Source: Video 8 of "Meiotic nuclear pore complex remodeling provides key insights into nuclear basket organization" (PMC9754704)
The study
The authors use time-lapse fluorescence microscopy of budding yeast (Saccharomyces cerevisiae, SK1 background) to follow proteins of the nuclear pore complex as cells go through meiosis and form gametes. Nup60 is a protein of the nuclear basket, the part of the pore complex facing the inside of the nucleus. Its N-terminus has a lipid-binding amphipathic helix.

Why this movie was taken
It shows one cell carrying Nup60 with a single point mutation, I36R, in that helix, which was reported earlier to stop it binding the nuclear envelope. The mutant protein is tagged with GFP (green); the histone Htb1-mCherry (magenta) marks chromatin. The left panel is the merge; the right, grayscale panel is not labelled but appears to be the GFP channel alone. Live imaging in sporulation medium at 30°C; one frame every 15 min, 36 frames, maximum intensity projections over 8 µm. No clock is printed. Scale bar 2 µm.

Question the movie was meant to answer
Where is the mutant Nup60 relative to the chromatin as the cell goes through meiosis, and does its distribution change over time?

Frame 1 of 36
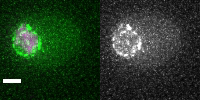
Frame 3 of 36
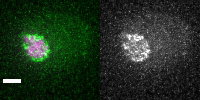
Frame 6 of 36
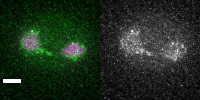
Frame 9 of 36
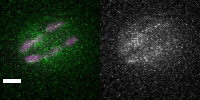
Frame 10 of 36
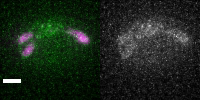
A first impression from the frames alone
Rim loss begins before anaphase I, while the chromatin is still one mass. The rim is distinct in frame 4. In frame 5 it is blurred and weak around an undivided Htb1 mass, and it stays dim on both nuclei in frame 6. Division of the protein between two nuclei cannot cause a change that precedes division, and bleaching would not preferentially dim the edge. A switch at meiosis I entry, perhaps Polo-dependent phosphorylation, is a plausible inference and would mean basket remodelling is not limited to meiosis II.

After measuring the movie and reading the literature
Pore protein loosens just before chromosomes separate
In one yeast cell with a mutant nuclear-pore protein, the protein's ring at the nuclear edge fades one 15-minute frame before the chromosomes separate; the source paper already shows and measures this in the same cell.

Nup60 sits on the inner face of the nuclear pore, held by a region that binds the pore core and by a helix that binds the membrane. Here the helix is disabled by I36R. The first reader saw the rim fade one frame before the chromosomes parted and suggested a Polo-dependent switch. No kinase test exists for I36R itself, so that cause is inferred in this cell.

The fading is real, in 1 of 1 cells. The rim/interior ratio is 0.90-1.09 in frames 1-4 and 0.73 in frame 5, while chromatin is one round mass; the correlation of GFP with chromatin goes from at most 0.39 to 0.74. It survives five mask thresholds, and blurring earlier frames to the sharpness of frame 5 does not reproduce it. Several measurements temper this. Interior signal stays within its earlier range, so the movie alone shows rim loss, not a proven move inward. A GFP-outlined mask gives a smaller drop that overlaps frame 2. Total signal and sharpness each fall 9%. Frames 6-8 do not help, because other pore proteins shift the same way after division.

Both other Nup60 movies with intact phosphosites repeat it: the helix deletion 15 min before division and wild type 5 min before. Pom34 and Mlp1 do not. The phosphosite mutant dips slightly and is equivocal. Each is one cell.

The paper supplies the populations. In the same cell as this movie, single-slice detachment index is 1.32 at -45 min, 2.15 at -15 min and 2.25 at anaphase onset, which supports release into the nucleoplasm. Helix-deletion cells rise before anaphase (n=31) while wild type does not at -10 min (n=35). In metaphase arrest the helix-deletion protein detaches only if Cdc5 is present (n=153 against n=110), and induced Cdc5 is enough in prophase. Against a complete phosphosite account, the nine-site mutant is still partly detached at anaphase I, though the core protein Pom34 also rises, for reasons the authors ascribe to measurement at different stages.

So the reader's interpretation is partly supported: remodelling at meiosis I, and Cdc5 as its driver, are the paper's central findings in wild type and helix deletion, and are extended to I36R by inference. The observation is in the source paper, down to cell and frame. Figs 8 and S7, opened as a check, do not image this protein. Four searches found no other report of the timing. What remains is emphasis: helix mutants start earlier, partly from a higher baseline, and 15-min frames cannot say by how many minutes.

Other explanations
(a) Blur, motion or shape as the main cause: 0.05. For: sharpness down 9%, projection. Against: simulated blur to that sharpness does not reproduce the change in any of frames 1-4; the authors' single slice shows a filled nucleus, DI 2.15; no such drop in Pom34. (b) Loss or bleaching of rim protein rather than release to the interior: 0.06. For: interior is not above its earlier range, total falls 9%, and blots show later loss of I36R protein. Against: bleaching should not dim the edge selectively, and the single-slice index rises. The movie alone cannot separate release from selective loss. (c) Anaphase already begun but hidden end-on: 0.03. Against: round mass; authors stage this frame at -15 min; dAH cells rise at -10 min. (d) Free or degraded GFP: 0.01. Against: no mutant-specific lower GFP band; a reviewer pressed the stability point.

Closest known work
PMC9754704 (source, opened): same cell, same frame, same timing, and the kinase tested in wild-type and dAH strains. Left as new: nothing in the observation; only emphasis on earlier onset in the helix mutants. PMC9071577 (opened): Nup60 N-terminal truncations mislocalise; no anaphase I timing in the passages read. PMC10987667 (opened): meiotic phosphoproteome and Cdc5 waves; no text match for Nup60. PMC12574999 (abstract only): basket displacement in ageing yeast. PMC13384433 (abstract only): Nup60 anchors Ulp1 in meiosis.

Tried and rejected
First mask included the scale bar and was replaced. The GFP-outlined mask gave a weaker effect and is reported. Blur simulation and threshold scan did not remove the effect. My earlier claim that interior signal rises is withdrawn: it rises only relative to frame 4. My earlier use of frames 6-8 as evidence against blur is also withdrawn, because other nucleoporins shift after division too. Four searches found no other report of this timing; Meszaros 2015 was not found or read.

